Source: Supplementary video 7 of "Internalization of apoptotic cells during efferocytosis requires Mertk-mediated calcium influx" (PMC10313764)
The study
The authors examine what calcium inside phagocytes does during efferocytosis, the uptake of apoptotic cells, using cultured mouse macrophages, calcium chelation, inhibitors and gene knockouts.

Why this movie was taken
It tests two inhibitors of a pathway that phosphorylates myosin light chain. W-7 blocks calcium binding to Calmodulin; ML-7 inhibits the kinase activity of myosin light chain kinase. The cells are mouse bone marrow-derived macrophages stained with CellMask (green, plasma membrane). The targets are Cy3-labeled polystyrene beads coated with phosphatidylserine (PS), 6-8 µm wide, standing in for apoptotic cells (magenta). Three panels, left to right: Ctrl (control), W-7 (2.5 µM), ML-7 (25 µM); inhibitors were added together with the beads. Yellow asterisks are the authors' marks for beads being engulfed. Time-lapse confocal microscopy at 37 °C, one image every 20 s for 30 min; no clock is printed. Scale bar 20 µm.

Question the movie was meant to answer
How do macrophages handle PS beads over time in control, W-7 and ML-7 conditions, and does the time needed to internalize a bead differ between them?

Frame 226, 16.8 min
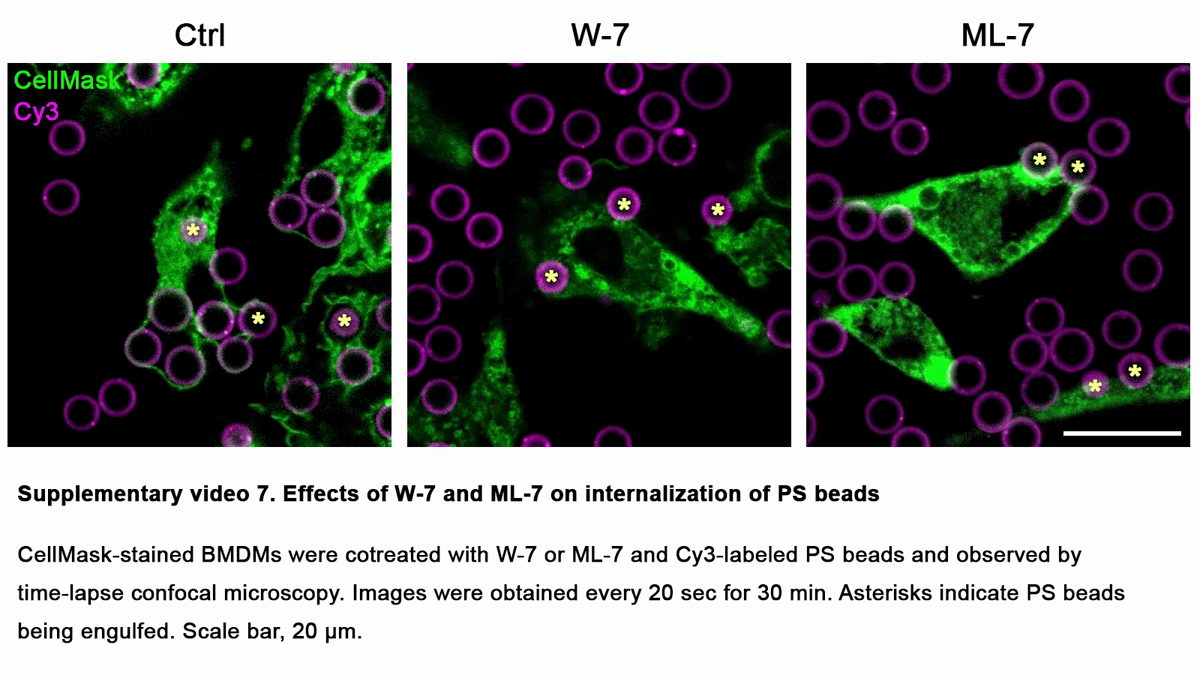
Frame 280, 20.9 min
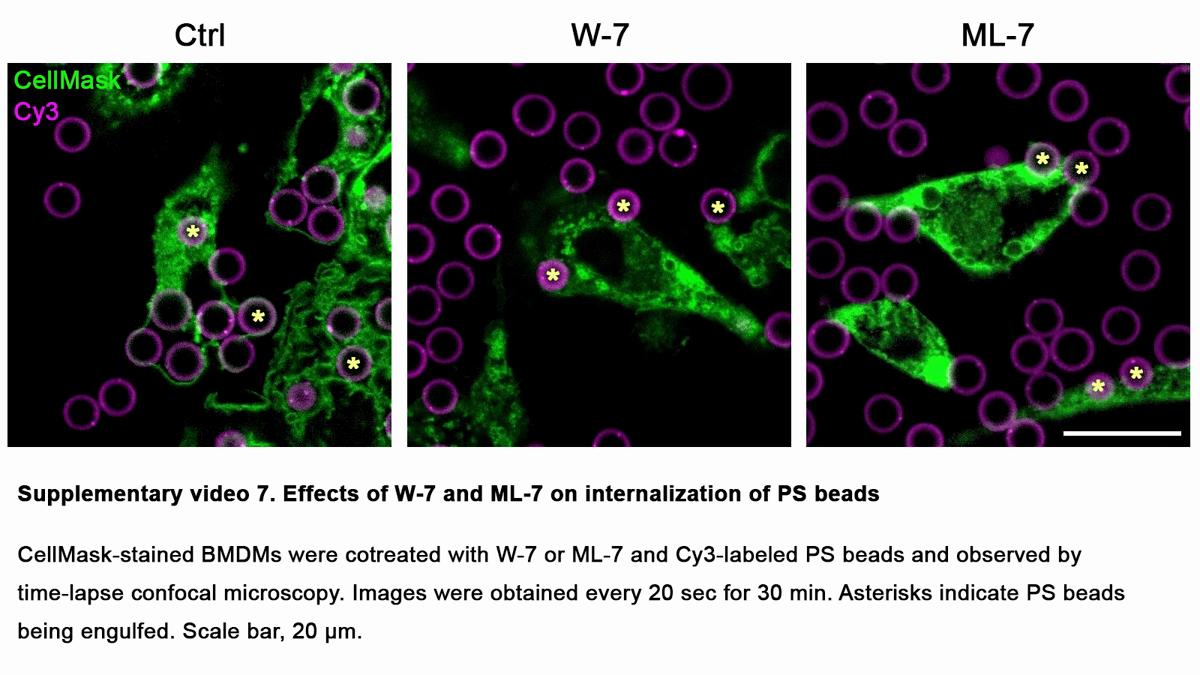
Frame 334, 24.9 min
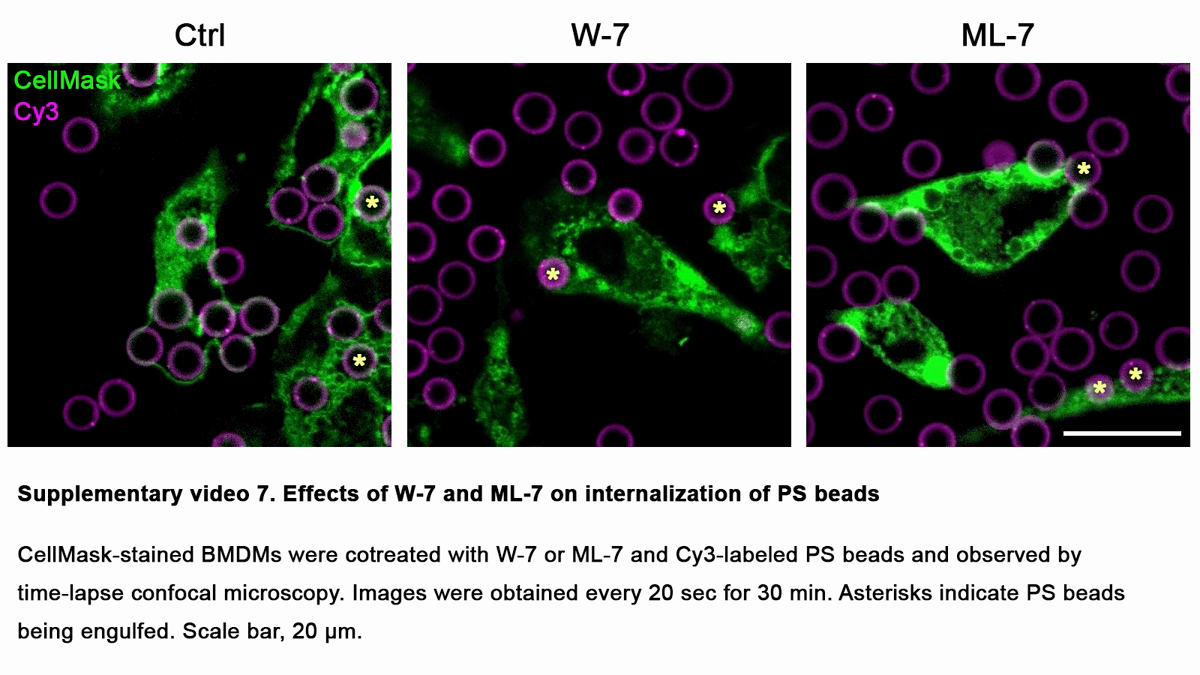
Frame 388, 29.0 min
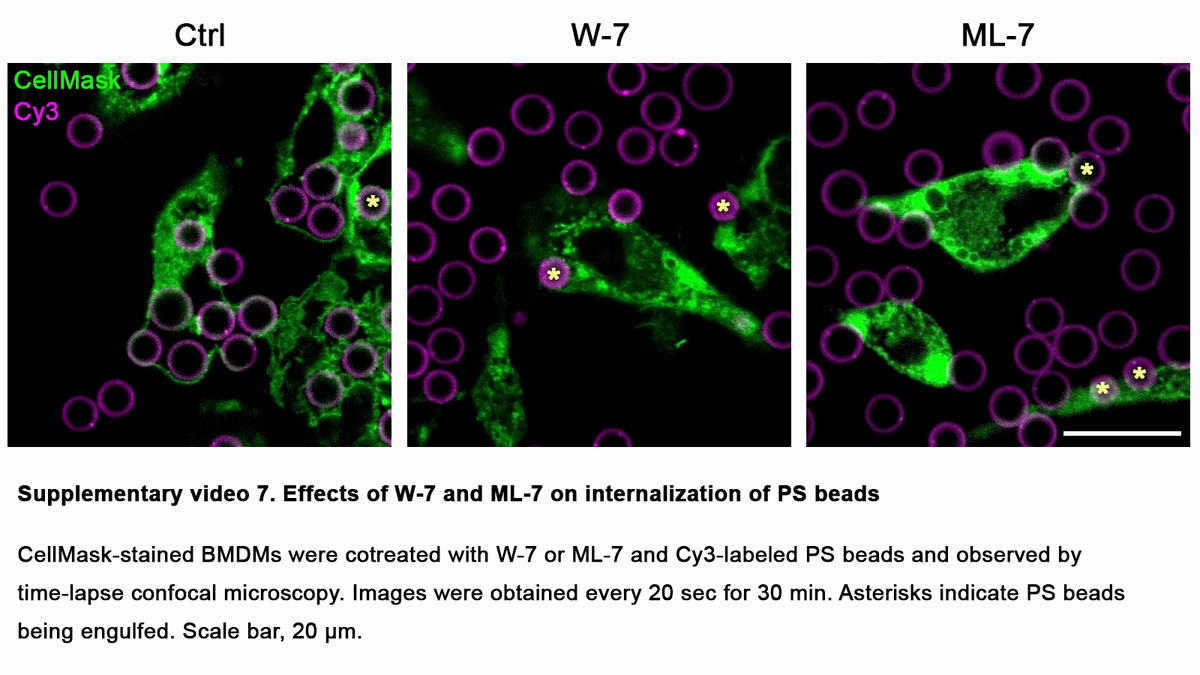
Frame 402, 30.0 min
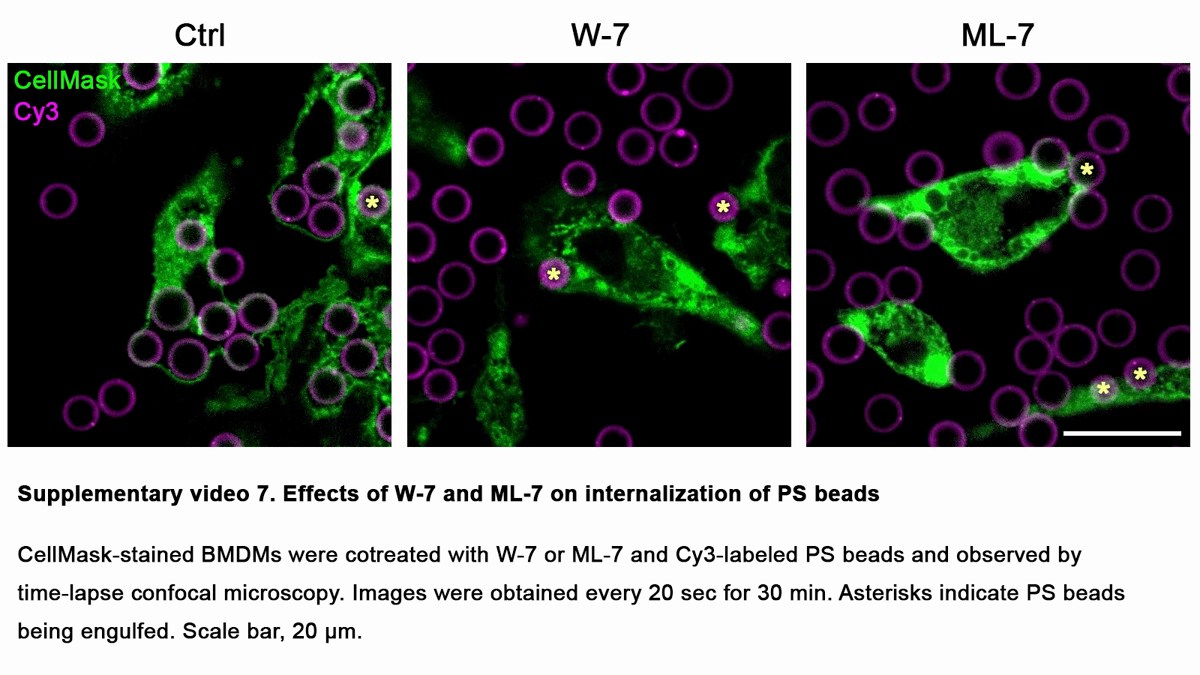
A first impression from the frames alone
Individual beads switch between hollow-ring and filled-disc appearance, suggesting that the cell lifts or lowers them along the viewing axis. Seen: the unmarked lower left bead in this territory is a ring at about 18.9-19.7 min, a filled disc at about 20.5-22.2 min, and a ring again by 23.1 min, during the strong ruffling phase. Later the lower marked bead, a ring at 25.7 min just after losing its mark, becomes filled at about 26.6-27.4 min and opens again by the end, as a new sheet extends. The central cell's beads stay rings during both changes. Established: a confocal section through the equator of a surface-labelled bead gives a ring, and one near its pole a smaller disc. Inference: ruffling cells exert local axial forces of micrometre scale on beads, including one already counted as internalized. Pulling inward may be vertical and invisible to lateral tracking.

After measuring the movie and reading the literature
Beads beside a macrophage move vertically
Three beads held in one macrophage's ruffles shift by roughly 2 micrometres along the viewing axis and return within minutes, probably upwards, while beads elsewhere in the same picture stay level; what moves them was not shown.

What the movie cannot settle comes first. It has one optical plane, so neither the direction of bead motion nor membrane beneath a bead is seen. The one test I could make of a local membrane cause failed: CellMask signal in a fixed annulus does not follow bead radius in any of the three beads (shift p 0.20-0.46). An earlier association in one bead used an annulus tied to the radius and is withdrawn.

What stands is the motion. In one control macrophage's ruffled territory, 3 of 3 tracked beads change apparent size and return, each on its own schedule. The lower left bead goes from 3.2 to 2.2 µm radius between 18.0 and 21.3 min while its centre fills (core/rim 0.02 to 0.92), then reopens. The lower marked bead does a smaller version at 25-29 min, and an upper bead is nearly a disc at 14-19 min. Four of four far beads vary by only 0.10-0.17 px, which excludes focus drift. In the lower left bead a rim speck keeps its bearing while two others enter and leave the disc: another latitude of the same sphere, not a dye change. Sphere geometry gives about 2.5 µm.

Upwards is inferred. Settled beads are cut near their equator, leaving no room to sink that far, and landing beads go disc to ring. That the cell moves them is also inferred, from their place in ruffles and from minutes of support against fast sedimentation. Passive lifting by crowding is not excluded.

The reader's "axial forces" is therefore only partly supported: the minimum load is about 0.1 pN, and hidden inward pulling is not shown. A W-7 bead and a bead beside an MLCK-knockout J774 cell in video 8 make similar trips, so the motion is not confined to this cell. The automatic counter performed poorly in video 8, flagging 6 of 32 free and 0 of 26 contact tracks, so I claim no rate, contact rule or drug effect. Inward transport after a lift occurs in 1 of 3 beads and is dropped.

The paper times internalization in one plane and shows no bead heights in Fig. 4, Fig. 1, Supplementary Figs 3 and 4, or the passages and legends read. Macrophages lifting bacteria off glass is published, as is pushing a target out before uptake. What is left is a reversible excursion of PS beads in one cell: a modest new case. A fast z-stack would decide direction and cause.

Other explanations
1. Focus drift: rejected, <0.02. Four of four far beads steady; the three beads move at different times.
2. Cy3 change without movement: rejected for the lower left bead, <0.02. Radius shrinks with fill and the speck pattern changes and returns. Not checked by specks in the other two.
3. Another bead dropping into place: rejected for the lower left bead (smooth over about 10 images, same speck). Not excluded for several automatic dips in video 8, which are not counted.
4. Rolling: cannot shrink a sphere's section; small tilt possible. 0.05 as main cause.
5. Downward movement: needs beads standing on thick membrane, or a plane higher than inferred. 0.2.
6. Passive lifting (crowding, neighbouring beads, flow): 0.15-0.2. Supported by the failed CellMask test and by video 8 beads with little membrane in contact. Against: minutes-long support, and isolated far beads steady.
7. Myosin dependence: cannot tell. One W-7 bead and one bead beside an MLCK-KO cell do it; the ML-7 panel has little ruffling.

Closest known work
- PMC3791455 (opened), nearest: macrophages push a lamellipodium under surface-bound E. coli and lift it off before engulfing it. Same: macrophage, target leaving the glass. Differs: adherent bacteria, one-way, membrane beneath shown by IRM and x-z sections, which this movie lacks.
- PMC3029235 (opened): neutrophils push zymosan out by about 1.03 µm before taking it in (0.12 µm for antibody-coated). Same: reversible micrometre displacement. Differs: other cell and target.
- PMC8585483 (opened at passages): early outward rim force balanced by pulling at the cup base. Differs: force on deformable beads, no lift trajectory.
- PMC7948798 (opened at passages): 3D imaging of ruffles, cups and sinking phagocytosis. No lifting found in the passages read.

Left as new: only a reversible, repeated axial excursion of PS beads, in three beads of one cell.

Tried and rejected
- CellMask as the driver: 0 of 3 beads pass. The same test gives low p by chance in stationary beads with no real motion (far3 0.02, far4 0.00, c2 0.00), so it is weak either way.
- Lift before transport: 1 of 3 beads.
- First tracker locked onto asterisks for some beads; replaced with masking.
- Automatic counter, video 7: validated dips in 0 of 33 free and 3 of 39 contact tracks. It missed two of the three beads visible by eye. In video 8 it went against a contact rule: 6 of 32 "free" and 0 of 26 contact tracks, partly bead swaps and partly beads just beside a cell. So no rate, contact effect or drug comparison is claimed.
- Videos 1, 2, 3, 6 opened and not usable.

